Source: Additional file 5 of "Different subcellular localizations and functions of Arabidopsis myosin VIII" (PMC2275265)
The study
The authors express fluorescent fusions of truncated Arabidopsis class VIII myosins in plant cells and compare them with membrane and endosome markers, to learn where these myosins sit and what they might do, including in endocytosis.

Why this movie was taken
It is one of several two-colour movies pairing truncated ATM1 with an endosomal marker. An abaxial leaf epidermal cell of Nicotiana benthamiana transiently co-expresses (Agrobacterium infiltration) RFP-ATM1(IQ-tail), a myosin VIII fragment lacking the actin-binding motor head and expected to act as a dominant negative, and GFP-ARA7, a Rab5 ortholog marking endosomes. Three panels: left, labelled ATM1, magenta; middle, labelled ARA7, green; right, unlabelled, apparently the overlay. Laser-scanning confocal; the two colours were acquired one after the other, so fast objects may be offset between channels. Images every 1.3 s, played at 8 frames per second; no printed clock, and the file seems to contain repeated frames (about 20 distinct of 59). Scale bar 5 µm. The focal depth is not stated.

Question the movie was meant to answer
How do the ATM1 and ARA7 signals each behave over time in the same cell, and how do they relate to each other in space?

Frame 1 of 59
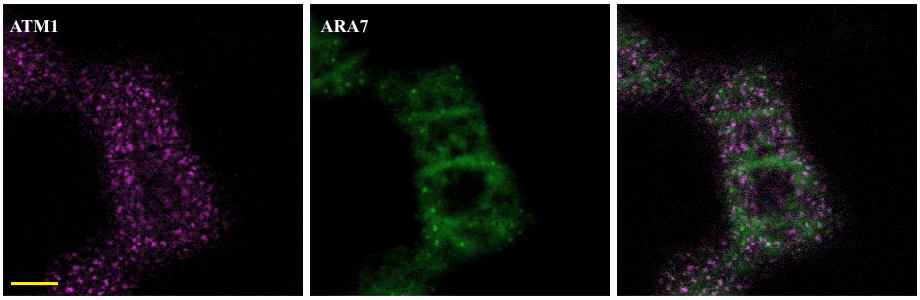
In this leaf pavement cell, a thin layer of cytoplasm lies between the plasma membrane and a large central vacuole, and endosomes sort internalised membrane within it. From other work, ARA7, a Rab5 GTPase, cycles between an inactive cytosolic pool and an active form on endosome membranes, and plant endosomes travel largely along actin, driven mainly by class XI myosins. Myosin VIII ATM1 is linked to the plasma membrane and plasmodesmata (PMC10357013), and possibly to endocytosis. The ATM1 fragment keeps the IQ motifs and tail but has no motor, so it can report where the tail binds but cannot walk on actin, and it may displace the native myosin.

ATM1 is gathered into many small, densely spaced puncta across the lobed cell face, suggesting a plane at or near the cortex. ARA7 is arranged differently: a diffuse, probably cytosolic pool is concentrated in transverse strands, with fewer bright puncta that are probably endosomes. ARA7 is depleted from a rounded area about 5 µm across, where the vacuole or an organelle probably presses toward the cortex; fainter ATM1 puncta persist there, as expected if they are membrane-associated. Most ARA7 puncta are separate from ATM1, but roughly a third lie within 0.3 µm of an ATM1 punctum; about half of that would be expected by chance in so dense a pattern. One frame cannot show whether either population moves.

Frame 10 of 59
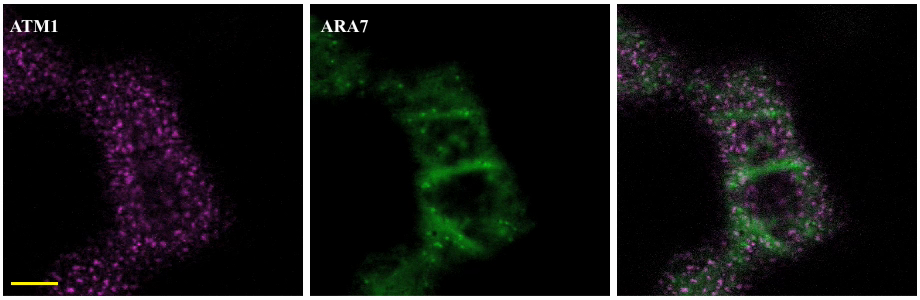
The cytoplasm is remodelling beneath a cortex that hardly changes. Over about 4 s, allowing for repeated frames, the ARA7-rich strand bordering the depleted area goes from a broad arch to a straighter, brighter band, then widens again at one end, while an oblique strand fills in on the area's opposite side. This probably reflects cytosol and endosomes flowing into strands that actin bundles organise and tension straightens, although strands shifting into the focal plane would look similar. Brightening here need not mean more Rab5 activation, because most of the strand signal is diffuse.

ARA7 puncta are mixed in behaviour: several at the cell edge stay nearly in place, while those along the strands change arrangement between images, too quickly to track individually. ATM1 keeps its dense, punctate pattern and forms no matching strands, which supports tail binding at a stable cortical site rather than on streaming endosomes; in other work the same tail also holds relatively stable positions in the plasma membrane (PMC8750215). Overlaps remain a minority of ARA7 puncta, many expected by chance, and sequential acquisition makes them unreliable for moving endosomes.

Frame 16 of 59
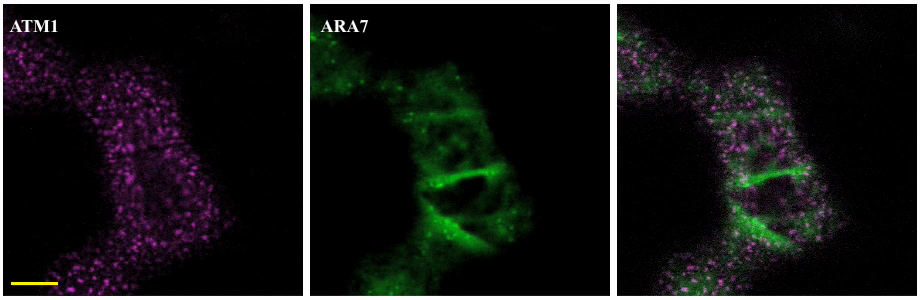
The two ARA7-rich strands flanking the depleted area keep reshaping, and do so independently. Over roughly 2.6 s, the transverse one narrows along much of its length into a straight, bright band, while the oblique one first sharpens along its edge, then broadens and shows puncta within it. The cytoplasm is probably being redistributed along bundled actin under tension, by myosin XI, with strand shifts in depth an alternative. Meanwhile, the more distant transverse strand loses its brightest puncta and dims, so there is no general gain in ARA7 signal.

Endosome mobility depends on location. Puncta beside the oblique strand rearrange or disappear between images, whereas a soft-edged trio between the transverse strands and a group near the cell margin barely move, perhaps because they are tethered or away from active tracks.

Many brighter ATM1 puncta hold position as the strands change, reinforcing the cortical reading. The motorless fragment has not abolished cytoplasmic movement, although without a control a partial effect cannot be judged.

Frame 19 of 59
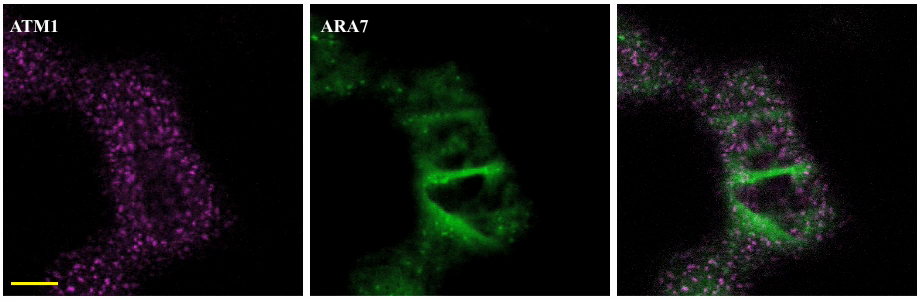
Cytoplasm now links the two ARA7-rich strands along the cell margin. In what is probably a single 1.3 s step, diffuse ARA7 fills the gap between their near ends, leaving the depleted area with a smooth, closed boundary there. The oblique strand changes from an uneven band dotted with puncta to a smoother one with a concave edge, the shape expected of cytoplasm stretched around a vacuole under tension, though a small shift in depth could contribute. Its remaining puncta lie mostly on the flank away from the depleted area, so endosomes and the diffuse pool are rearranging differently.

At the far margin, ARA7 puncta again stay roughly in place. The soft-edged trio blurs into one patch, so my earlier reading of it as tethered endosomes is less secure; it may be pockets of cytosol.

ATM1 puncta neither gather along the new connection nor visibly rearrange with it, so their distribution remains uncoupled from this bulk cytoplasmic movement.

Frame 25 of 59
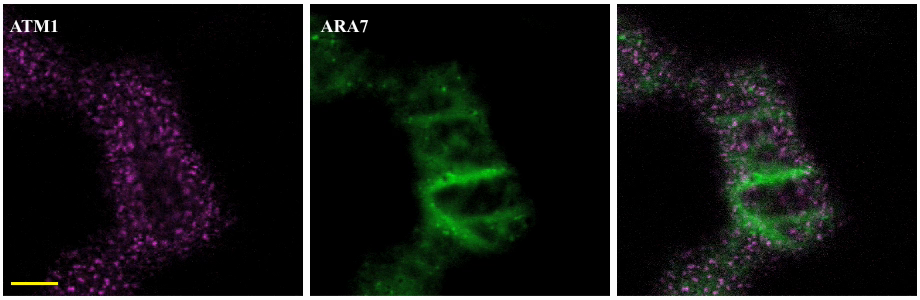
A new cytoplasmic strand forks from the oblique one and reaches the far cell margin, over probably two 1.3 s steps. ARA7 signal there first forms a faint edge along the depleted area, then a continuous band, leaving a darker pocket between the two branches. Cytoplasm already in that lobe is probably being gathered onto an actin bundle, because the diffuse signal is replaced by a band rather than advancing as a front; a strand entering the focal plane is the alternative. The transverse strand broadens and now curves smoothly into the oblique one. A gap about 0.5 µm wide in it is probably an unlabelled organelle excluding cytosol.

One elongated ARA7 punctum beside the oblique strand stays put while the strand reshapes, so my earlier link between strand proximity and mobility was too simple; attachment to active tracks may matter more. ATM1 forms no corresponding fork, again separating its binding sites from the moving cytoplasm.

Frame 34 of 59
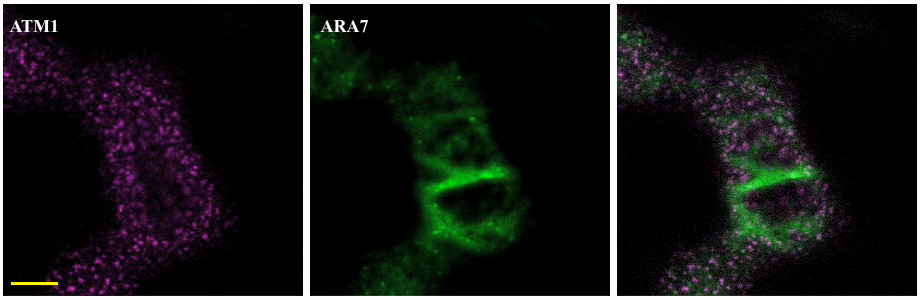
The transverse strand gains a second cytoplasmic root, then tightens again. Over about 4 s, ARA7 first sharpens from a faint haze into a side branch, leaving a darker wedge between the two roots. The shared trunk swells to roughly 2 µm, then narrows to a straight, bright band bordering the depleted area. Cytosol probably enters along converging actin bundles, and tension then compacts it; the strands could also shift in depth, but the ATM1 pattern stays in focus, so the imaging plane itself has hardly moved. Meanwhile the earlier fork on the opposite side loosens: its pocket partly fills and the oblique strand breaks into finer threads, so these branches are short-lived.

One bright ARA7 punctum, probably a single endosome, moves about 0.4–0.5 µm per step along the more distant strand toward the far margin, ending about 0.2 µm from an ATM1 punctum that was already there. Some smaller ARA7 puncta away from the strands hold position, consistent with tethering. The elongated punctum beside the oblique strand is replaced by a cluster, then reappears about 0.5 µm away, so its hold was temporary.

ATM1 forms neither the new branch nor the band, so its largely steady, probably cortical puncta stay uncoupled from this remodelling.

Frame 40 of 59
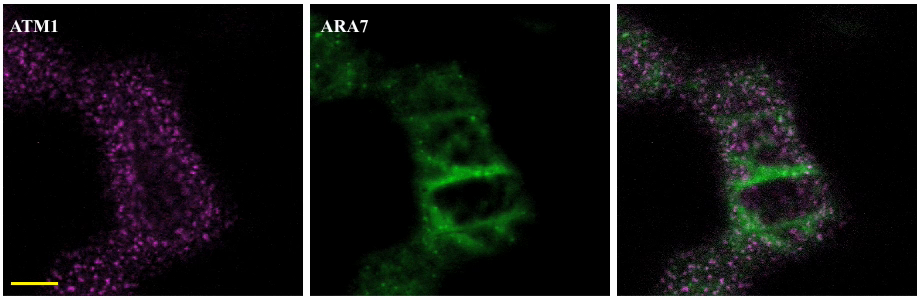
The cytoplasm is reopening the fork on the far side of the depleted area. Over probably two 1.3 s steps, a dark cleft roughly 0.3 µm wide first splits the oblique strand lengthwise. Diffuse ARA7 beside it then condenses into a narrow, nearly straight band reaching the far margin, and the cleft widens into a wedge. The cleft is probably vacuole pushing between two separating actin-bundle-supported strands, though an unlabelled organelle or a depth change could contribute. Because the fork returns close to its earlier site, I would revise "short-lived branches": the cytoplasmic filling is transient, but the underlying track may persist.

The transverse strand pinches near the far margin, then partly refills, while its side branch thins and shows a row of ARA7 puncta, probably endosomes along the same track. Several puncta near the oblique strand and far margin stay in place throughout, consistent with tethering.

ATM1 shows neither cleft nor fork, so its puncta remain spatially uncoupled from this remodelling.

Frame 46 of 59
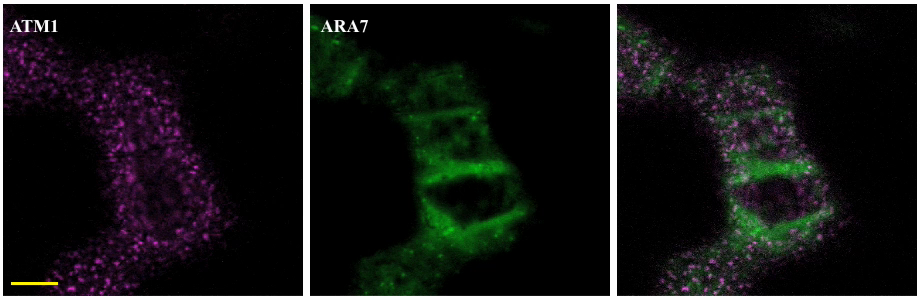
The cytoplasm is shifting from a forked arrangement toward a single route along the inner branch. Over probably two 1.3 s steps, the band reaching the far margin thickens and brightens, while the outer branch loses definition as the dark wedge between them fills with diffuse ARA7. The band now meets the oblique strand at a sharp angle, giving the depleted area a V-shaped border. This suggests two actin-supported strands under tension, pulling on a shared junction, though a depth shift could contribute. The band's survival supports a persistent track. The transverse strand relaxes to about 2 µm wide and its row of bright puncta disperses into a more even signal.

Endosome mobility still differs: one bright ARA7 punctum appears on the inner band and is gone one step later, probably carried along or out of focus, while two puncta near the far margin and one beside the more distant strand hold position.

ATM1 puncta follow none of these changes.

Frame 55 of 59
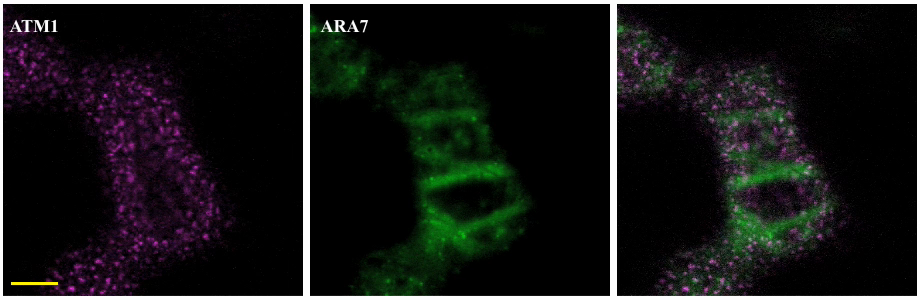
The cytoplasm reverses its apparent merging: over probably three 1.3 s steps, a dark pocket up to about 2 µm long reopens between the inner band and the outer branch. My reading of a shift toward a single route therefore did not hold; both tracks probably persist while the cytoplasm around them varies, with depth shifts still possible. The transverse strand tightens at one end and develops narrow dark slits at the other, suggesting separating bundles or elongated organelles excluding cytosol.

ARA7 puncta cluster in the oblique strand, spread out, then appear at its junction with the band; they may be travelling, but identities are lost between images. Others flash up along the band and vanish within a step. A bright punctum beside the distant strand stays put, about 0.2 µm from a steady ATM1 punctum. A long-stationary punctum at the far margin instead appears to let go, reappearing about 1 µm away in the last step while the ATM1 punctum beside its old site does not move. A dark core about 0.5 µm wide ringed by ARA7 drifts steadily toward the near margin, about 1.2 µm in the last two steps (near 0.45 µm/s); it is probably an organelle carried in cytosol, though an enlarged endosome is possible.

ATM1 remains densely punctate and mirrors none of this.

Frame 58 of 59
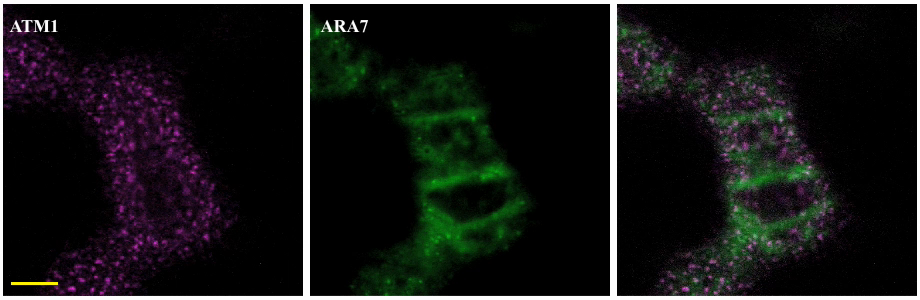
The cytoplasm keeps redistributing along its existing strands, probably within a single 1.3 s step. The transverse strand thins from about 1.5 to 1.2 µm over much of its length, while diffuse ARA7 and a few puncta gather into a brighter swelling at its far end, where the dark slits had been. The more distant strand sharpens at the same time. Cytosol probably moves along the bundles, though the strands could also shift in depth. The dark pocket lengthens to about 3 µm toward the junction, so the inner band and outer branch separate further, and the band takes on a more curved edge.

ARA7 puncta regroup on the near side of that junction, but one on the distant strand and some at the near margin hold position, as tethered endosomes would. The punctum that left its far-margin site shifts again, by about 0.4 µm. The ringed dark core drifts only 0.2–0.3 µm further, so it has slowed.

ATM1 puncta again show no matching change. Throughout the movie, the fragment has behaved as a largely separate, steady, probably cortical population. A minority of ARA7 puncta do lie beside ATM1, including some that stay for many images, so association with a subset of endosomes cannot be excluded.

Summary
A thin layer of pavement-cell cytoplasm lies between plasma membrane and vacuole. Over about 25 s (20 distinct images), it reorganised continuously beneath a cortex that hardly changed. ARA7 marked a diffuse, probably cytosolic pool and scattered puncta, probably endosomes. At 0 s, an arched strand bordered a rounded, ARA7-depleted area, probably vacuole or an organelle. By about 7 s (frame 16), straight transverse and oblique strands flanked it. By about 14 s (frame 34), the transverse strand had a second root and the oblique one had loosened. By about 20 s (frame 46), a band to the far margin gave the area a V-shaped border; by the end (frame 58), a pocket separated this band from an outer branch. Mean ARA7 signal in this part of the cell rose by roughly a quarter by 12–13 s, then partly fell, so material probably entered the imaged layer as well as moving within it. Actin bundles and myosin XI probably drive this, but neither was labelled. Strands may shift in depth, but a general focus change is unlikely because the ATM1 pattern stayed the same. ATM1 stayed densely punctate, probably cortical, and formed no strands.

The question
The movie answers partly. Behaviour over time is clear: 93% of the brighter ATM1 puncta are found again one image later and 84% after 25 s (10% by chance), whereas for ARA7 puncta the figures are 46% and 11%, the latter close to chance. ATM1 does not follow the ARA7-rich strands, best seen in frames 16 and 34. Spatially, most ARA7 puncta are separate from ATM1, but about 28% lie within 0.3 µm of an ATM1 punctum, against 16% expected from crowding. This modest excess shrinks when weak ARA7 spots that channel leak could explain are left out. By the same measure, about two thirds of ARA6 endosomes in the companion recording lie on ATM1, against about 6% by chance, so the association with ARA7 is much weaker. Sequential acquisition can create or hide overlap on moving endosomes, so association with a stationary subset remains possible. The movie cannot show whether the fragment inhibits endocytosis: it has no fragment-free cell or uptake marker.

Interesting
1. Strands return to similar sites. The distant transverse strand never disappears, but it is sharpest near frame 7, weakest in frames 34–40 and sharp again by frame 58. Persistent actin tracks may fill with cytoplasm intermittently. Moderately sure, because depth changes could mimic this; image an actin marker in fast z-stacks, with and without latrunculin B.

2. Some ARA7 puncta stay put beside moving cytoplasm, and the hold can begin or end. One travelled along the distant strand, stopped about 0.2 µm from an ATM1 punctum by frame 34 and stayed to the end, about 10 s. Another stayed about 0.3 µm from ATM1 at the far margin for over 20 s, then was found about 1 µm away in frame 55. They may be tethered to cortical actin, ER or plasma membrane. The events are fairly secure; a role for ATM1 is not, since long-lived puncta show only an uncertain preference for ATM1 over chance. Track them with faster, simultaneous imaging, and test whether native myosin VIII is needed.

3. ATM1 is fainter over the depleted area even as its ARA7 border changes shape, and it fades slightly across the middle of the cell face while parts of the margin brighten. The cortex may lie at a different depth there, with a slow drift, or tail-binding sites may be sparser. The dimming is fairly secure, its cause uncertain; z-stacks with plasma-membrane and cortical ER markers would separate these, and photobleaching recovery would test how stably the tail binds.

